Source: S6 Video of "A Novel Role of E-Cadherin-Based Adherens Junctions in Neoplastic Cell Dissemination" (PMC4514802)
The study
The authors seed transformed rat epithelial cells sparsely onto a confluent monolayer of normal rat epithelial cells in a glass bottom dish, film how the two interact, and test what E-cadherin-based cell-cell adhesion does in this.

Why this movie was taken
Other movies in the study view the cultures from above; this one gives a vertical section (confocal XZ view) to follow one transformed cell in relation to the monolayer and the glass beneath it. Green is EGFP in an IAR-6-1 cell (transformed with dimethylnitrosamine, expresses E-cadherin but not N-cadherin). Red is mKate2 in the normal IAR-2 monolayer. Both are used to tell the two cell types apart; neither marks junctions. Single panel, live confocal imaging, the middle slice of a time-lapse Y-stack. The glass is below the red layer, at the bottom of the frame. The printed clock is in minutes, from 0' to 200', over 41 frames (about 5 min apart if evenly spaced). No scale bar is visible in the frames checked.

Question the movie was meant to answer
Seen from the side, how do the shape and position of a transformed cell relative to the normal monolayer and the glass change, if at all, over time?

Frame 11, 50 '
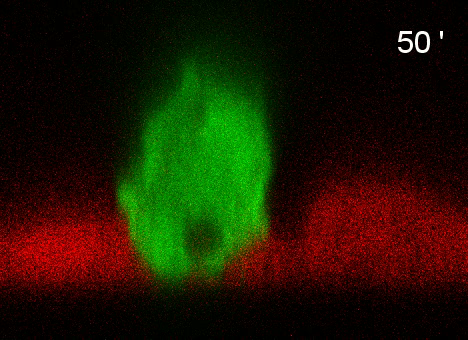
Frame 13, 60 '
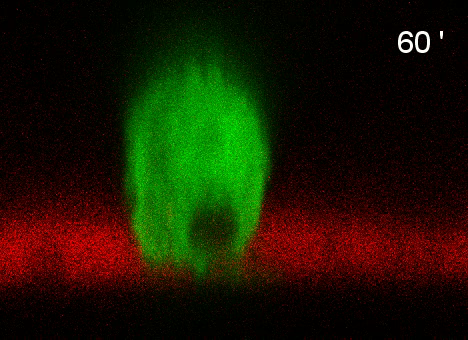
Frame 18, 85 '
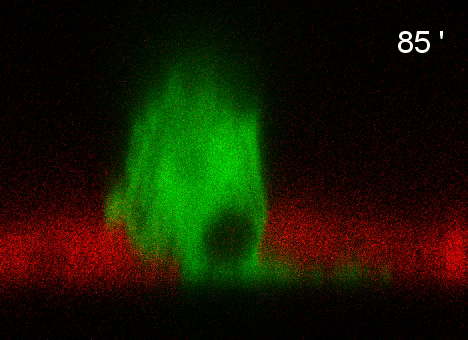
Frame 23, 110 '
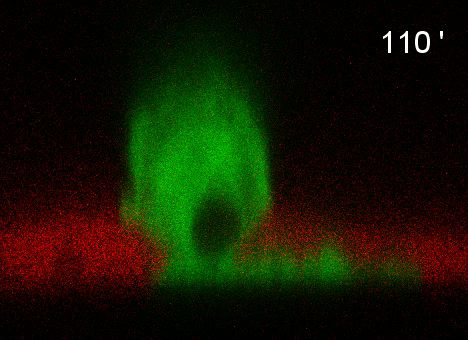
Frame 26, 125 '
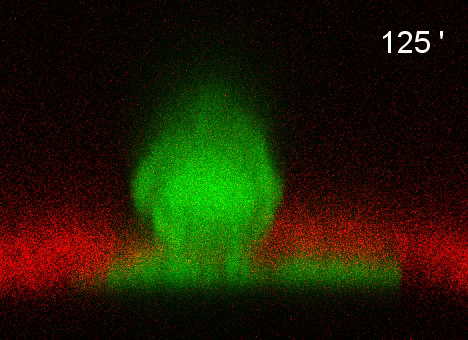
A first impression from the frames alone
Neighbour heaping twice precedes an advance of the transformed cell on the same side. Seen: the normal cell domes at 45-50', with a low strip left next to the transformed cell. The dome lowers at 55', and a new EGFP tip plus basal haze appears on that side at 60-65'. A larger dome forms at 175-185' while the EGFP sheet beneath shortens; by 190' the dome lowers as EGFP reappears farther out, and by 200' a thick wedge occupies that base. Inference: the neighbour may contract or lose basal adhesion and expose substrate, so normal-cell shape cycles could gate invasion. Dome and sheet may also exchange the same substrate space. With only two episodes, and a probable slice shift at 55-60', this may be coincidence.

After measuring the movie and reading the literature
Neighbour rounding not shown to gate invasion
In one filmed cell a normal neighbour does round up twice, but the first rounding is cut off by a jump in the imaged slice, the invader's biggest advance happens under a flat neighbour, and the later "advance" only regains lost ground, so this movie does not show that the neighbour's shape controls invasion.

What cannot be shown comes first. Gating would need repeats in several invading cells, and there is one side-view invasion movie. The one timing test possible came out flat. The claim rests on one cell and two domes.

A transformed cell sits on a normal monolayer and works its base through to the glass. The first reader saw the normal cell on one side heap up twice, each time before an advance on that side. Both heaps are in the pixels: 68 to 105 px by 50', and 76 to 121 px by 185', about 7 to 10 and 8 to 12 µm.

The first heap cannot be tied to the first pseudopod. The 55-60' step has the worst slice match of all 40 steps by two measures, with a shift in background and glass line, and the invader's vacuole, lost by 55', is back at 60'. Against calling the heap itself an artefact, it grows at 45-50' while slice similarity is normal, and it is already falling at 55'.

The main invasion needs no heap: the tip runs about 170 px (17 µm) from 60' to 110' under a flat neighbour. In favour of the first reader, basal red there does decline before the green arrives, as a thinning neighbour would give.

The second heap is continuous: the red layer becomes taller and narrower over 170-185'. But the sheet had been shrinking since about 130'. It springs back at 190', a step that is not a clear slice jump, and at 200' is still short of its 125' reach in 8 of 8 measurement settings, and of its 110' reach in 6 of 8. The order seen is retraction, dome, return. Basal red rose before green returned, so no vacated strip was waiting. The dome stayed tall and moved outward, cleft over the new green wedge. Pushing by the invader, a mitotic neighbour or a taller cell in the slice all remain possible.

The non-invading control shows two smaller bumps without invasion, one ending at a slice mismatch. Two substrate-level movies cannot report height.

The paper does not discuss doming, though its 200' panel shows it; it describes entry at borders with junction disruption. Gating by a rounding barrier cell is known for fly macrophages.

Verdict: domes confirmed, precedence only partly, gating not supported. One ambiguous episode in one cell remains. Full XYZ stacks with a chromatin marker would settle it.

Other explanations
1. Neighbour rounding or contraction frees substrate and gates advance. For: episode 2 timing; in the first advance red at the base falls 0.44->0.32 from 20 to 5 min before arrival, as a thinning neighbour would give. Against: in the re-advance red ROSE 0.40->0.69 before arrival; the largest advance has no dome. About 10%.
2. Mitotic neighbour. For: rounding in about 20 min, dome about 12 µm high, two lobes at 195'. Against: no chromatin marker or visible plate, lobes very unequal, they merge at 200'. About 25% as cause of dome 2.
3. The transformed cell acts on the neighbour: its retracting sheet lets or makes the neighbour rise, then the wedge displaces it. For: retraction comes first, cleft lies over the wedge. Against: one slice, one cell, no force measurement. About 35%.
4. Another cell or a taller part moves into the slice. For: right texture correlation -0.01 at 165->170', vacuole section changes at 180-190'. Against: left texture and green Dice stay ordinary, and the profile narrows as it rises. About 30% for episode 2, about 50% for episode 1.
2-4 can overlap.

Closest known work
Nearest: PMC9271085 (opened), a commentary on Akhmanova et al. 2022; the original was not opened. A dividing ectodermal cell's rounding at the entry point admits the first Drosophila macrophage, shown by blocking and accelerating mitosis. Same: a barrier cell's rounding can gate entry. Differs: immune cell in vivo, causal tests. Left as new here: only one uncontrolled episode of an epithelial neighbour rounding beside an invading transformed cell's retracting and returning sheet.
PMC6497229 (opened): endothelial gaps open autonomously and cancer cells may use them. Differs: endothelium, gaps at vertices; no gap is seen here.
PMC10238207 (opened): tumour protrusions push and pull; lowering endothelial RhoA increased extravasation, so contractility resists passage.
PMC3933692 (opened): endothelial myosin reorganises in reaction to tumour-cell entry, the opposite order to the claim.
PMC4514802 (source, opened): same movie, no neighbour analysis.
PMC8337086, PMC12110144 (abstracts only): mesothelial retraction or clearance under tumour or endometriosis spheroids.

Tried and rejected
Lagged dome-advance correlation: no effect; weak negative, few events, includes the 125' splice.
Arrival-aligned basal red: mixed. First advance falls before arrival (0.44->0.32, then 0.23 at arrival), which favours thinning ahead of the cell; the re-advance rises, which does not.
S5 future-footprint red is flat at 0.83-0.87 until about 145', then declines to 0.57 together with green entry: does not separate cause from displacement.
A pure slice artefact for episode 1 was narrowed: growth at 45-50' is at normal slice similarity.
A slice jump for the 185->190' re-extension was tested and not shown.
Mitosis: no plate made out, not decisive. S7: no height. Vacuole area is a crude proxy; values at 125-175' pick up other dark patches and are not used.

